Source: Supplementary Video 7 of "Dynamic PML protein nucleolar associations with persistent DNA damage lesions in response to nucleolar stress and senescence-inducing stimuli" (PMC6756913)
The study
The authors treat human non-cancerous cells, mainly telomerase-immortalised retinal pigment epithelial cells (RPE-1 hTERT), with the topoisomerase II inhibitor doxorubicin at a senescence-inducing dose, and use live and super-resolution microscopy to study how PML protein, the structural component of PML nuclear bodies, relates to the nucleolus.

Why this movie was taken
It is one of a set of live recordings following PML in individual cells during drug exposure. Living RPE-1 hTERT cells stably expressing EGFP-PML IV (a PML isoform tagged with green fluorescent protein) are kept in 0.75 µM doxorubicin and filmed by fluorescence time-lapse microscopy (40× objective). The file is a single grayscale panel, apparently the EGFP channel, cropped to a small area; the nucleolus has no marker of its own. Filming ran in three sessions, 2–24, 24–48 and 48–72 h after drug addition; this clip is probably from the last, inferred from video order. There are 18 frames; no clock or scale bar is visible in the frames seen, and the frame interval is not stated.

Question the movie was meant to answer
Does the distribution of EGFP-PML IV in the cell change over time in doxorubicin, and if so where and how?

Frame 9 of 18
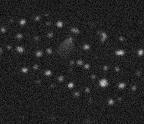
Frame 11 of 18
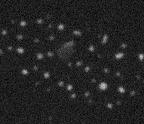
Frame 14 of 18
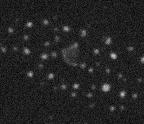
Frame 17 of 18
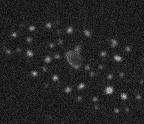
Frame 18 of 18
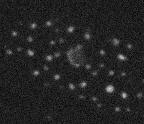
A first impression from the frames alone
The two ends of the PML layer draw together as its rim forms. Frames show: by rough eye measurement on the contact sheets, the distance between the tip body and the dim body that becomes the lower end falls from about 80 sheet pixels in frames 1-9 to about 72 in frames 12-14 and 64-66 in frames 16-18, a loss of roughly a fifth. Bodies to the left, spaced in a similar direction, close by only about a twentieth. The tip body also separates from the elongated body just above it. Inference: the underlying surface may be shrinking and rounding, as expected for a nucleolus that loses rRNA synthesis and segregates, or a cohesive PML sheet may be drawing its attached bodies inward. The notes describe PML gain but not this change in geometry. Foreshortening by tilt is the main alternative.

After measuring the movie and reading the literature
Two PML spots close in as cap spreads
In one cell, as a PML layer spreads over what is probably a stressed nucleolus, the spot at its tip and a spot it later reaches end up about 15% closer together, but other pairs of spots in the same nucleus close by as much or more, so this does not show that the nucleolus shrinks or that the layer pulls.

What counts against the finding comes first. The shortening is one pair in one cell, other pairs in the same nucleus shorten as much, the one other cap-forming movie I opened shows no such contraction (0 of 1, and its exact pair cannot be followed), and the deciding tests, 3D registration and nucleolar size, cannot be run on this file.

In doxorubicin, PML coats part of the nucleolus as a cap. This movie appears to be cap#4 of Figure 4A, from about 63 h at 5-min steps (matched by eye). The first reader saw the tip body and a lower body close in as the rim forms.

The closing is there. Tracking gives 22.3 px in frames 1-9 and 18.9 px in frames 14-18, 15% less, and 15-17% at three other detection scales. The tip also parts from the body above it, 10.0 to 13.8 px.

The description needs two corrections. The lower body is not an end of the layer until about frame 12: the gap before it is near background to frame 10 and fills over frames 11-14, while the layer's area grows. And the closing is not special: after dropping one faulty track, 3 of 50 pairs of similar length shorten as much, including two bright bodies away from the layer. In the claimed window the tip's own shift, after affine registration, is ordinary: 10 of 24 other bodies move as much. The lower body moves more (3 of 24 as much), but it is being engulfed, and a simulated rim pulls its fitted position by up to 0.8 px. The tip's unusual movement (1 of 24 as large) comes in frames 4-8, before contact.

Against my reading, a uniform tilt or shrinkage predicts only about 1%, and the pair is still near the bottom of the distribution. Some local motion is real; its cause is not seen.

I favour spreading and uptake of a body already there, amid individual body movements (about 65%). Nucleolar compaction is known within 15-20 min of CX-5461 in HeLa (PMC9385865), but here there is no nucleolar marker and no visible nucleolar shadow. Pulling by the PML sheet is possible but untested.

The source paper describes cap growth and pictures a body at a cap's end (Figure 3A), but in Figures 2-5, Supplementary Figure 7 and the passages read it measures no such distance. What remains new is small: one distance change in one cell.

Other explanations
1) The nucleolus shrinks and rounds (about 18%). For: shown for RNA polymerase I inhibition by CX-5461 within 15-20 min in HeLa (PMC9385865). Against: acute there, about 63 h of drug here (Figure 4A); no nucleolar marker; no contraction in Video 4 (0 of 1); tip not unusual late. 2) The PML layer draws attached bodies inward (about 7%). For: lower body leaves its neighbour 25 (8.3 to 10.2 px) and its late shift is large (3 of 24 others as large). Against: the rim fitting bias acts the same way; the unusual tip movement comes before the layer reaches the lower body. 3) Tilt or height change of these bodies (about 10%). For: no height information. Against: whole-nucleus affine fit does not explain it; local height change stays open.

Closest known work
PMC6756913 (source, opened): cap genesis and shape changes, bodies at cap ends; no spacing measured. PMC9385865 (opened, passages): nearest for the proposed process; nucleoli become smaller, compact and round under CX-5461 in live HeLa; differs in drug, cell, timing and no PML. PMC11466457 (opened, passages): PML-nucleolar associations after topological stress; searched words gave only a background passage. PMC10081344 (opened, passages): RPA194 loss segregates nucleoli; no PML layer motion. PMC2854101 (not opened): PML body assembly in living cells. Left as new: only the distance change of one pair in one cell.

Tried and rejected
Whole-field affine change as sole cause (predicts about 1% shortening); locally weighted affine (similar); detection scale (ratio 0.83-0.85); rim bias as sole cause (up to 0.8 px); bleaching or repeated frames (mean 35.0-35.7, frame differences 10-13). Seeing the nucleolus as a shadow failed. Pair 1-10 was dropped from the comparison as a track fault. Contraction in Video 4 not found.

